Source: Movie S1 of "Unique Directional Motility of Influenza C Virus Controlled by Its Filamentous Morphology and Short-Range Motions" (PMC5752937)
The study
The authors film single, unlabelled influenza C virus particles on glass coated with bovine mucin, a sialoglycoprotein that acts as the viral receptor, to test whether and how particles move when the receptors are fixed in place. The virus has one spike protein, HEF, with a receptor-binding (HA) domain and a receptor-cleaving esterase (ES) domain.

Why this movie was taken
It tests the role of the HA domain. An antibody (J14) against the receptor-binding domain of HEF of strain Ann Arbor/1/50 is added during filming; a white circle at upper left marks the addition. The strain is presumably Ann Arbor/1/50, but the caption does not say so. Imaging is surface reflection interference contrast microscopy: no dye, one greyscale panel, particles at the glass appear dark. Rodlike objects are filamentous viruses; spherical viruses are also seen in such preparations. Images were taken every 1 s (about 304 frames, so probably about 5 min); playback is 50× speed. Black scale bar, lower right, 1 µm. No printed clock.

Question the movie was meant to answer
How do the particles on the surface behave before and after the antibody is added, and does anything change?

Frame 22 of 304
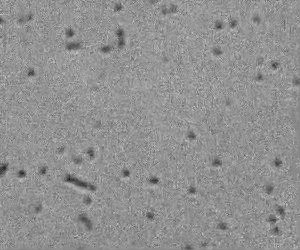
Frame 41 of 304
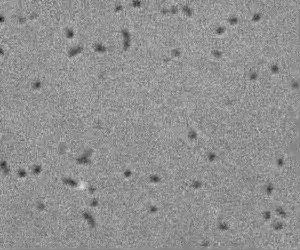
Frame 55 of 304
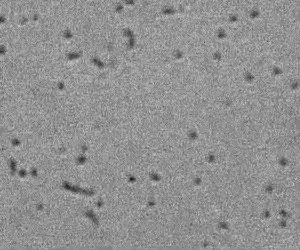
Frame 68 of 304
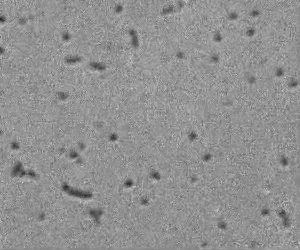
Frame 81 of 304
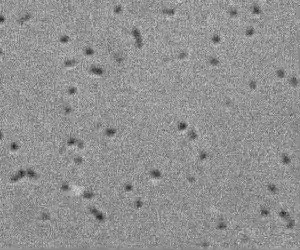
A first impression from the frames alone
Each filament moves across its own axis, so filament orientation appears to set direction. Seen: the upper-left horizontal rod moves down the field by about 1.5 µm between frames 18 and 122 (about 14 nm/s). The short rod to its right moves the same way by about 1.2 µm between frames 52 and 165 (about 11 nm/s), after an abrupt jump and rotation near frames 44 to 52. The upright rod meanwhile moves to the right. Directions differ but each is broadside, and speeds are similar. A common flow cannot easily produce this. Inference: filament shape may convert non-directional HEF turnover into directed rolling, and the abrupt rotation before the second rod's steady run suggests that reorientation resets the heading. Only three or four filaments are present, so this is a pattern to test.

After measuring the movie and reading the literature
Rod-shaped influenza C viruses travel sideways, as reported
Rod-shaped influenza C viruses on a receptor-coated surface mostly travel broadside (10 of 11 rods tracked, 7 of them clearly), but the source paper already shows this and explains it by receptors being cleaved behind the rod.

Influenza C virus carries one spike, HEF, that both binds and destroys its receptor. The first reader saw rods in Movie S1 moving across their own length, each its own way, and suggested that orientation sets heading, perhaps by rolling. First, what is untested: neither the receptor gradient nor rolling can be seen in these movies, and the idea that a jump resets heading rests here on one event.

The motion is real. Before the antibody, two roughly horizontal rods move down by 1.4 and 1.2 µm, and an upright rod moves right by 2.0 µm. Speeds are 10-13 nm/s across the axis and 0-3 along it. A fourth rod at lower left does the same. Net heading is 79-82 degrees from the axis in these four of four. The long filament fails the whole-track test because parts of it lift off; in its longest whole-length run it too moves broadside, 8.2 px across against 1.0 along. Flow or drift is unlikely: round particles average only 2.3 nm/s and go in mixed directions.

With no filament dropped, 10 of 11 tracked in six movies lean to broadside, 7 of 11 clearly (mean sin-squared 0.78, random 0.50, p 5e-5). They include the AA filaments of S3, S4 and S5. The exception among these movies is S8, a short Taylor filament, with 9 of 24 steps backwards.

Does orientation steer? In S4 and S5, the two AA movies with turns, heading follows the body with slopes of 0.92 and 0.84. In A, B, C, S3 and the S2 rod the slope is not significant, and rod B rotates by about 96 degrees while still going down. The jump of rod B near f42-46 fits a stand-up and flop, but a swap of virions is not excluded.

The source paper already has this. Fig 3A superimposes filaments lying across their paths, Fig 3C and Fig 5 show the stand-up, flap and flop, and Figs 1D and 7 explain broadside travel by a cleared band behind the rod. The text says that shape makes direction persist but does not generate it, and argues against simple one-way rolling. Fig 2C is this movie. Influenza A filaments instead move along their HA-NA axis (PMC6516830).

So the observation is confirmed, the shape-heading link is partly supported, and rolling is unproven. Only the angle statistic is not printed. Interest is low.

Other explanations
1. Flow or stage drift. For: A and B share a heading; round particles have a small mean leftward motion of 2.3 nm/s. Against: C and E go elsewhere, movers go in mixed directions, near-still particles stay put. Probability 0.03.
2. Memory of the cleaved track sets the heading, and the axis only tends to lie across it. For: in rod B the lab heading is as steady as the heading relative to the axis (SD 18 and 19 degrees); five of seven AA rods tested give no significant slope. Against: S4 and S5. It shares its cause with the best explanation, so the two are not fully separable. Probability 0.15.
3. Simple one-way rolling about the long axis. Untested here; the paper argues against it from the J-shaped rod of S3 that kept going straight. Probability 0.15, as a mode within the best explanation.
4. Tracking artefact from parts leaving the glass. It explains the failure of D and affects the S2 long rod, but not the four rods A, B, C, E or S3. Probability 0.02.

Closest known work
PMC5752937 (source, opened): same virus, movies, broadside motion and heading change after a flop; lacks only the angle statistic.
PMC6516830 (passages opened): filamentous influenza A moves away from its NA-rich pole, along its HA-NA axis, by a ratchet. Same cleavage-bias principle; direction relative to the rod differs.
PMC5366856 (opened; the words filament, rolling and long axis gave no match): influenza A crawling and gliding, called random by the source paper.
PMC10214370 (passages opened): influenza A on receptor-density gradients; nothing found on rod heading.
PMC6107293 (not opened, abstract opening only): NA-dependent rolling of influenza A.

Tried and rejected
A first automatic track of rod A caught its round neighbour and was replaced by the f20-122 track. Net heading against mean axis is meaningless for rods that turn (S4 gives 1 degree, S8 52), and gives 41 for the S2 long rod; lagged steps were used instead. A first statistic on eight chosen filaments (0.87) left out D, S8 and the S2 long rod; it is replaced by all 11 (0.78). The S2 long track merges with neighbours at times (length 53 px), so it counts weakly. The null turns each whole track by a random angle; the 11 filaments were chosen by eye. A search for a theory of rolling influenza rods found no indexed paper.

